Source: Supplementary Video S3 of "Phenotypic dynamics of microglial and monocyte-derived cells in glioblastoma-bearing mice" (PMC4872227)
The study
The authors graft a spheroid of DsRed-expressing GL261 mouse glioma cells into the cortex of immunocompetent LysM-EGFP//CD11c-EYFP reporter mice and follow immune cells in the growing tumour through a cranial window, alongside flow cytometry and immunostaining.

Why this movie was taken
It is one of the time-lapse recordings used to study how the fluorescent immune cells behave in the tumour. It is an intravital two-photon recording in an anaesthetised mouse at day 28 after grafting. Red: tumour cells (DsRed). Green: LysM-EGFP+ cells (reporter for peripheral myeloid cells). Yellow: CD11c-EYFP+ cells (reporter for microglia and dendritic cells). Single panel, 36 frames, one every 5 min; the printed clock runs from 0 to 175 min. Scale bar 20 µm. Time-lapse stacks in this study were taken 20 to 200 µm below the dura mater; the exact depth shown here is not stated.

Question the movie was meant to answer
Over about three hours, what do the green and yellow cells do in shape and position, relative to each other and to the tumour cells?

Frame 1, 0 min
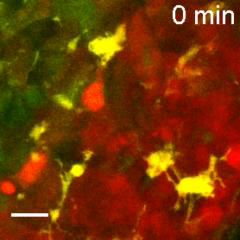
This is a late-stage glioma (day 28) in living mouse cortex, where DsRed tumour cells share the tissue with two immune reporter populations. CD11c-EYFP marks activated microglia and dendritic cells, while LysM-EGFP marks myeloid cells arriving from the blood. In healthy brain, microglia keep their bodies still and survey with fine, constantly moving processes; in tumours they typically become stouter and can turn amoeboid, whereas recruited dendritic cells and monocytes can crawl. The recording asks which of these cells move, which only reshape, and whether they engage each other or the tumour.

At the start, DsRed cells fill much of the field, some as sharp, bright bodies roughly 10 to 15 µm across, the rest as dimmer, packed tissue. The EYFP cells are already diverse. One has a bulky body about 20 µm long and several thick processes, two of which reach a more compact neighbour, a shape that suggests activated microglia. Another is blunt and almost process-free, its tapered end pointing at a bright tumour cell. A third is slender, with a rounded swelling. LysM-EGFP signal is mostly diffuse at the less DsRed-rich side, with few distinct cells. EYFP overlying one elongated tumour cell could mean contact, uptake or mere overlap in depth. Motility cannot be judged yet.

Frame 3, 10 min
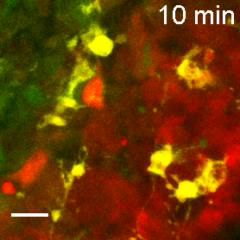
Several CD11c-EYFP cells are remodelling within minutes, while the bright tumour cells and the slender EYFP cell hold their places to within about 2 µm, so tissue drift cannot explain the change. The large multi-process cell gathers into a compact body, first opening a small hole at one end and then spreading a lacy, ring-like extension toward a bright tumour cell. Such rings suggest actin-driven ruffles or cups that sample the surroundings, but no DsRed uptake is evident. The blunt cell withdraws its tapered end from another tumour cell and rounds up, probably through cortical contraction.

An EYFP process or cell body becomes distinct beside that tumour cell, curving along its flank without clearly engulfing it. A small EYFP neighbour stays put for 5 min, by when a faint strand links it to this curved structure; its bulk then shifts about 12 µm along that line, leaving a thin tail behind. Cytoplasm flowing along an existing process would look like this, as would a small cell crawling. The EYFP overlying the elongated tumour cell has gone, arguing against stable uptake there. Distinct LysM-EGFP cells remain scarce.

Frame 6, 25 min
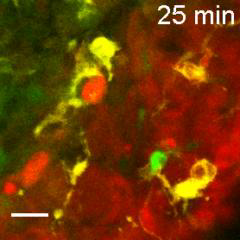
A LysM-EGFP cell now joins the CD11c-EYFP cluster. It appears beside the compact EYFP cell at 15 min, shifts about 7 µm into that cell's place by 20 min, then nearly stops and rounds up, with an EYFP process from the neighbouring cell reaching its base. The two lay side by side, so this is not one cell changing reporters; the EYFP body has thinned, been covered or slipped out of the imaged depth, leaving only faint remnants. Whether the contact carries any signal is unknown.

The neighbour's lacy extension resolves into two closed loops, one still about 6 µm wide at 25 min. Such persistence favours phagocytic cups or large vacuoles over brief ruffles, though neither holds bright DsRed.

Around the flanked tumour cell, the curved EYFP structure arches over the top while the blunt cell sends a new process down the other side. The tumour cell loses its tapered ends and rounds up, but remains only partly enclosed. On the side away from it, the small EYFP mass thins into a continuous arm whose bright tip is back at its starting place by 20 min, more like one branched cell moving its contents than a small cell crawling.

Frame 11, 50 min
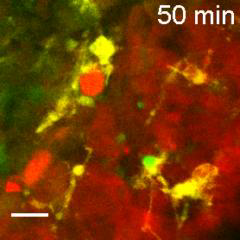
The LysM-EGFP population shows two behaviours side by side: docking and fast crawling. One cell stays attached to its CD11c-EYFP partner throughout, about 35 min since it first appeared there, flattening against it at 45 min and rounding again. A second emerges just below at 30 min, lingers, then leaves elongated with a trailing tail, at about 2-3 µm/min from 35 min on. It dims by 50 min, probably passing out of the imaged depth. That speed suits amoeboid crawling by a monocyte or neutrophil, which this reporter cannot separate.

A solid EYFP body is visible again beneath the docked cell, so thinning or cover, rather than departure, best explains its earlier loss.

The large EYFP cell keeps its place while its loops narrow and the interior of one turns more DsRed-rich than the tissue around it. A cup closing on tumour material would do this, but so would tumour signal from behind.

EYFP also closes the gap along the flanked tumour cell, which shifts about 4 µm into the arch. Its lasting DsRed argues against digestion so far. The slender cell merely rounds its body, in place.

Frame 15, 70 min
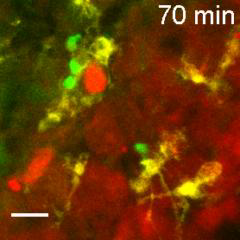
LysM-EGFP cells now gather at the flanked tumour cell. None touches it until a few appear at 60-65 min, and by 70 min three round cells, each about 7 µm wide, line up along its CD11c-EYFP-covered side. Attractants released there could draw them in, but shared passage along a vessel or tissue track would look similar. They move too far between frames to match individuals. One lies against the tumour cell at 65 min, where a notch appears and is gone 5 min later; brief indentation or overlap could explain this.

The blunt EYFP cell opens dark, persistent hollows, probably vacuoles or macropinocytic cups, and runs a thin process around the opposite flank before it fades. The tumour cell stays intact.

Docking in the lower cluster proves temporary: LysM-EGFP cells shift around the EYFP cell from 55 min, and only one remains close at 70 min. That EYFP cell extends a frilly, DsRed-rich arm, while its large neighbour keeps one DsRed-rich lobe, making phagocytic sampling more plausible but still unproven.

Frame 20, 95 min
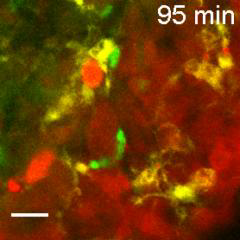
LysM-EGFP cells patrol around the flanked tumour cell rather than settle there. The row of three has gone by 75 min; over the next 20 min, cells turn up against its CD11c-EYFP neighbour, underneath, clear of the far flank and back on the original side. This spread weakens a single fixed track as the explanation. By 95 min, two elongated cells bend along the border of a dimmer tumour cell, one touching a small EYFP cell, as amoeboid cells following available gaps would do.

The blunt EYFP cell keeps its hollows and rebuilds its flank process, thick and hooked at 85 min, then shorter. The tumour cell moves about 3 µm toward it, still intact.

In the lower cluster, the EYFP cell turns lacy and its arm opens around a DsRed-rich area. In the tumour-dense region, a slender EYFP cell broadens, while a small DsRed fragment moves about 10 µm to meet an EYFP body, lying in line with its process. This is the best hint of uptake yet, though attachment or overlap remains possible.

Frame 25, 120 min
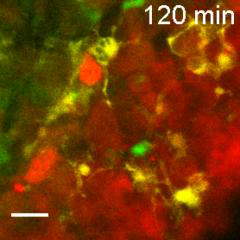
LysM-EGFP cells pass through in a brief surge. At 105 min about six spread around the flanked tumour cell, the dimmer tumour cell and the lower cluster; by 120 min only one remains distinct between these sites. Contacts are short: the cell on the small CD11c-EYFP cell at 100 min is gone 5 min later, with its host still in place. This fits amoeboid scanning better than stable docking, though cells may also leave in depth.

CD11c-EYFP cells instead work from fixed positions. The blunt cell becomes riddled with round hollows, probably vacuoles, and its flank process thins and advances about 6 µm to the dimmer tumour cell's tip. The flanked tumour cell keeps a pointed end beneath it from about 105 min, suggesting adhesion or squeezing, yet stays intact.

In the tumour-dense region, thin EYFP processes frame a DsRed area nearly 20 µm wide by 120 min, probably wrapping a whole cell. The nearby DsRed fragment is no longer distinct, so uptake, dispersal or defocus all remain possible. The large lower cell withdraws its long side process.

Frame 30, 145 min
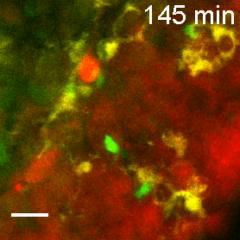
The CD11c-EYFP cells dismantle and rebuild their enclosures within minutes, so wrapping here is probably reversible. In the tumour-dense region, the thin arc around the DsRed area still stands at 130 min but is gone by 135 min, while EYFP gathers into thick bodies; by 145 min these are lacy again and bear a new ring about 10 µm wide. No bright DsRed cargo appears inside, so the wrapping, if it took in a whole cell, was temporary and closer to probing than engulfment.

The blunt cell shortens its flank process after 130 min and loses it by 145 min, while an EYFP strand becomes visible between it and the tumour-dense side. Its hollows persist: small and crowded at 140 min, then a dim, thin-walled part beside a compact body at 145 min. A LysM-EGFP cell, probably one crawling in, reaches that flank at 140 min; the tumour cell stays intact. Other structures dim together from 140 min, so a small depth shift may exaggerate these changes.

Elsewhere, one LysM-EGFP cell creeps at roughly 1 µm/min from the small EYFP cell. Another touches the lower-cluster EYFP cell at 140 min, then shifts about 12 µm beneath it, while the large neighbour arches an arm toward a DsRed-poor ring.

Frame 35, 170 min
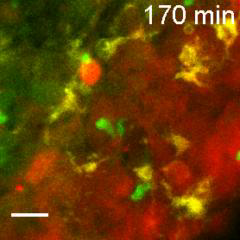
CD11c-EYFP cells keep probing from near-fixed bodies while more LysM-EGFP cells come into view. The small EYFP cell, nearly round at 145 min, puts out fine branches within 5 min. They shorten at 160 min, partly a depth shift, then span much of 20 µm at 170 min while its body barely moves, as surveying microglia would do. The large lower cell drops its arch by 150 min, branches, then compacts. In the tumour-dense region, the lacy mass splits into two bodies, and the ring narrows around a core that grows more DsRed-rich than the tissue nearby by 165 min, before EYFP fills it at 170 min. A cup closing on tumour material would look like this, though a tumour cell above or below could too.

LysM-EGFP contacts vary. One cell, probably from below, climbs to the flanked tumour cell's top by 155 min, and EGFP remains there until 170 min, without visible tumour damage. Another stays beneath the lower EYFP cell, apart from a step of about 7 µm away at 160 min; it or a replacement is back at 165 min. A third doubles back at roughly 2-3 µm/min and meets the small EYFP cell at 165 min, more like local searching than directed migration.

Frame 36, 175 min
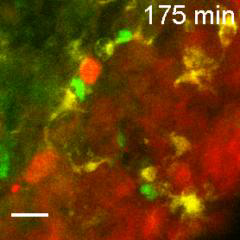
LysM-EGFP cells end the recording still exchanging contacts. The cell on top of the flanked tumour cell is gone, and an elongated one now fits between that tumour cell's lower side and a CD11c-EYFP neighbour. If it is the same cell, it crawled about 17 µm in 5 min, near 3.4 µm/min, plausible for amoeboid movement, but a newcomer is equally possible. Another LysM-EGFP cell sits on the blunt EYFP cell's outstretched process, perhaps using it as a foothold, and one still lies against the lower-cluster EYFP cell. Of the pair in open tissue, one disappears and the other, about 6 µm on, dims, probably leaving in depth.

The blunt cell shows a cluster of thin-walled hollows beside a compact body, probably vacuoles, with no bright DsRed inside. The small EYFP cell keeps its branches, while the large lower one compacts.

Over three hours, then, EYFP cells mostly reshape in place, while LysM-EGFP cells migrate between contacts that last from a single time point to about half an hour. The flanked tumour cell survives visibly intact, and uptake remains unproven.

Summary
In this late glioma, CD11c-EYFP cells mostly hold position and remodel, while LysM-EGFP cells crawl between them and the tumour cells. Early on (0-25 min), EYFP cells round up, extend loops and arch around one bright DsRed tumour cell. Distinct LysM-EGFP cells are scarce until one docks on an EYFP cell at 15-20 min and stays to about 50 min. A second crawls away at roughly 2-3 µm/min from 35 min, probably by amoeboid movement. LysM-EGFP cells become more numerous after 55 min: they line the flanked tumour cell at 70 min, peak around 105 min and again around 160-165 min. Contacts last from a single time point to about half an hour. From about 55 min the blunt EYFP cell develops hollows, probably vacuoles or macropinocytic cups. Elsewhere, an EYFP enclosure forms and comes apart by 135 min, a later ring narrows on a DsRed-rich core by 165 min, and the small EYFP cell regrows branches after 145 min. This suggests actin-driven probing, with engulfment possible but unproven. The flanked tumour cell remains visibly intact at 175 min.

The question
Partly answered. Most EYFP cells change shape far more than position, as the blunt, small and large lower cells show at 0, 25, 95, 145 and 175 min. The one apparent EYFP move, about 12 µm by 10 min, was probably material shifting along a process, whose tip was back by 20 min. LysM-EGFP cells alternate between round and elongated shapes and move between contacts (35-50, 95, 145 and 175 min). They favour the EYFP-wrapped areas: one lies within 16 µm of the flanked tumour cell's centre at 17 of 36 time points, all from 65 min, but never that close to the elongated tumour cell, which has little EYFP around it. This fits a focal spot for contacts, although a shared route through the tissue would look similar. The same group also reports frequent LysM-EGFP and CD11c-EYFP contacts in this glioma model [PMC6816183]. Neither population causes visible damage to the flanked tumour cell. The movie cannot establish phagocytosis, signalling or cell identity: depth is unresolved, and 5 min intervals prevent reliable tracking of the faster cells.

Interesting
The flanked tumour cell shifts about 13 µm toward the blunt EYFP cell between 0 and 95 min and stops by about 100 min, while the elongated tumour cell shifts only about 4 µm. It may migrate toward myeloid cells, be pulled by them or be pushed by tissue. I am confident of the relative shift, unsure of its cause. Faster volumetric imaging with EYFP-cell depletion could test this.

The small EYFP cell, probably the slender cell seen at 0 min, loses its long process, rounds up by 145 min and branches again by 175 min. Cell shape may therefore reflect a momentary state rather than a fixed type. Confidence is moderate because depth shifts. Tracking followed by staining for microglial markers would help.

LysM-EGFP cells in view rise from one or two in the first hour to about four afterwards, with short peaks. This might reflect chemotactic relays, vascular entry, a change in imaged depth or a response to laser injury; confidence in any cause is low. Varying laser dose, labelling vessels and Ly6G, and blocking chemokine receptors could separate these.

